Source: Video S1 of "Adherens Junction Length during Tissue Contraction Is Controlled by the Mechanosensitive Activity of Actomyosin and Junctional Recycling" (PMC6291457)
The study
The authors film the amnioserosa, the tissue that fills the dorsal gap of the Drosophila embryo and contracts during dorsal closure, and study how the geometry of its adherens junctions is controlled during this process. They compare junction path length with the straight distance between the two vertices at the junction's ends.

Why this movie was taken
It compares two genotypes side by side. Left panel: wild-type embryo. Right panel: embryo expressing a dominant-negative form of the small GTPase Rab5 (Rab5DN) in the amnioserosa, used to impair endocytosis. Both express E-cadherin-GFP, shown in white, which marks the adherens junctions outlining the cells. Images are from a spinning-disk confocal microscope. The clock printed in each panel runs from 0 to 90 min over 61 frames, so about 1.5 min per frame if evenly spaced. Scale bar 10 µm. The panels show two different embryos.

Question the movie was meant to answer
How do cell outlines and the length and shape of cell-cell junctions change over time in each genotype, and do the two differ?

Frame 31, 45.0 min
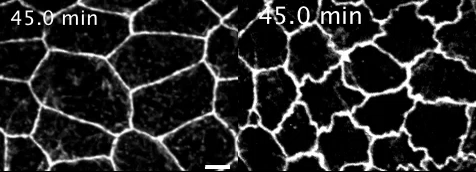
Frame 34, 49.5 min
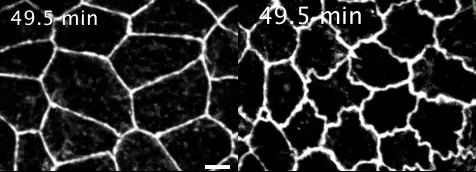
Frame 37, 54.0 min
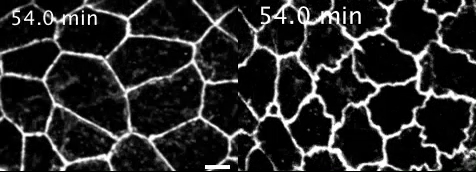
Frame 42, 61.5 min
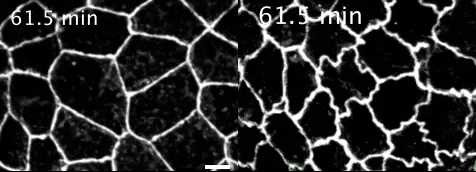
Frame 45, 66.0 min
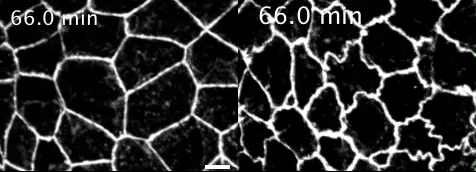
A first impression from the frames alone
A four-way wild-type vertex persists for about 45 min without resolving. Seen: from about 45 min to 90 min, four borders meet at what looks like one point. The crossing moves inward with the tissue, and no new junction clearly opens in either direction while the surrounding cells shrink strongly. The notes do not describe it. Established: in many epithelia four-way vertices are short-lived intermediates that resolve into a new junction, and lack of neighbour exchange has been reported for this tissue. Inference: one junction may have shortened to near zero and then stalled, because tension is balanced along the two crossing lines or because new junction cannot grow. This would be a limit case of junction removal, reaching zero length without topology change. A residual junction below resolution is possible.

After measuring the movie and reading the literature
A cell contact nearly vanished, then came back
In one place in one shrinking fly embryo tissue, a short contact between two cells shrank to about the limit of the image for about 26 minutes and then lengthened again between the same two cells, which did not swap neighbours.

What could not be tested comes first. This is one vertex in one wild-type embryo. No raw stack, myosin signal or laser cut at this vertex was available, and none of four other movies offers a comparable wild-type recording. Whether the junction ever reached zero length is therefore open, and my own fits lean against it.

The amnioserosa shrinks strongly during dorsal closure, yet its cells are reported to keep their neighbours. The first reader saw four borders crossing at a point from 45 to 90 min without resolving. The crossing is there, but its history is different. When the site enters the field, two three-way vertices are joined by a short vertical junction between the left and right cells. A two-vertex fit gives about 1.9 um in frames 20-29 and 1.3 um in frames 30-34, with this pairing in 15 of 15 frames. In frames 35-52 (51 to 76.5 min) the length falls to a median of about 0.2 um and never exceeds 0.8 um. From frame 53 the same junction opens again, in 9 of 9 frames with the original pairing, reaching 1.1-1.6 um in frames 55-61. A separate gap measure agrees in 7 of 7 of those last frames. The surrounding cells keep shrinking meanwhile.

Several measurements speak against a true four-way point. Against synthetic zero-length crosses, only 10 of 18 fixed-axis values in frames 35-52 are consistent with zero, with a longest run of four frames. In the free-axis fit, which is the one calibrated, 15 of 18 are above that limit. Bright apical signal over the vertex may inflate them. Five of 18 frames mildly prefer the swapped pairing.

The best account is an aborted neighbour exchange: a junction shortened to about the resolution limit, paused, and lengthened between the same two cells. The shortening, the return and the kept pairing are seen; the cause is untested. Failure to grow junction, as first proposed, is disfavoured, since it did grow. A second wild-type junction looks similar by eye, but its fit failed and it is not counted.

The source paper averages junction lengths; Figure 1A shows this crossing unmarked, and the text passages, Figure 6 and supplement pages read do not mention it. The nearest known result is in the fly notum, where lost junctions often re-form with the original topology. A large amnioserosa survey found no vanishing junctions except at ingression, which this case does not contradict. What remains new is one amnioserosa example of a familiar kind.

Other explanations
1) Four-way vertex lasting to 90 min without resolving (first reader): rejected; two vertices 2.6-4.0 px apart in 7 of 7 frames 55-61, visible by eye. 2) Short junction present throughout, never lost: the more likely form of the explanation, about 0.65; 8 of 18 fixed-axis and 15 of 18 free-axis values exceed the synthetic-zero limit. It still needs real lengthening after frame 52. 3) Unresolved swap then swap back: about 0.1; swapped pairing preferred in 5 of 18 frames but never decisively. 4) Tilt or projection near the rim changing apparent length of a residual junction: about 0.1; no z data to test it. 5) Stall from balanced tension or failure to grow junction: untested; failure to grow is disfavoured because the junction grew.

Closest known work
PMC5703647 (opened, passages), fly notum: nearest. Many cells reaching a four-way vertex fail to exchange and the lost junction re-forms with the original topology ('not shown'). Same: the outcome. Different: a tissue where exchanges occur. PMC11500814 (opened, passages): model with delayed reversible T1; cites vertices of four or more cells lasting 15-40 min in Drosophila axis elongation. Same: class and duration. Different: theory and another tissue. PMC10775355 (opened, passages), amnioserosa: no neighbour exchange and no vanishing junctions except at ingression, tens of embryos. Same: no exchange. Different: here one junction becomes nearly unresolvable and returns; since zero length is not established, this does not contradict that paper. What is left as new: one amnioserosa example. PMC4775222 and PMC6894751 seen only as search results.

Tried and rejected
A fit of a second wild-type short junction (bottom centre) failed: lengths jumped between about 2 and 20 px because wrong neighbouring vertices were caught. By eye it shortens in frames 17-20 and lengthens again by about frame 21-28 with the same pairing, but never becomes a clean X; not counted. A Rab5DN near-four-way vertex shows a thick short bar with a spike in frames 33-39 and a clear vertical junction by frame 46; not measured, not counted. The waist measure is noisy in single frames (frame 22 gives the opposite sign near the panel edge).

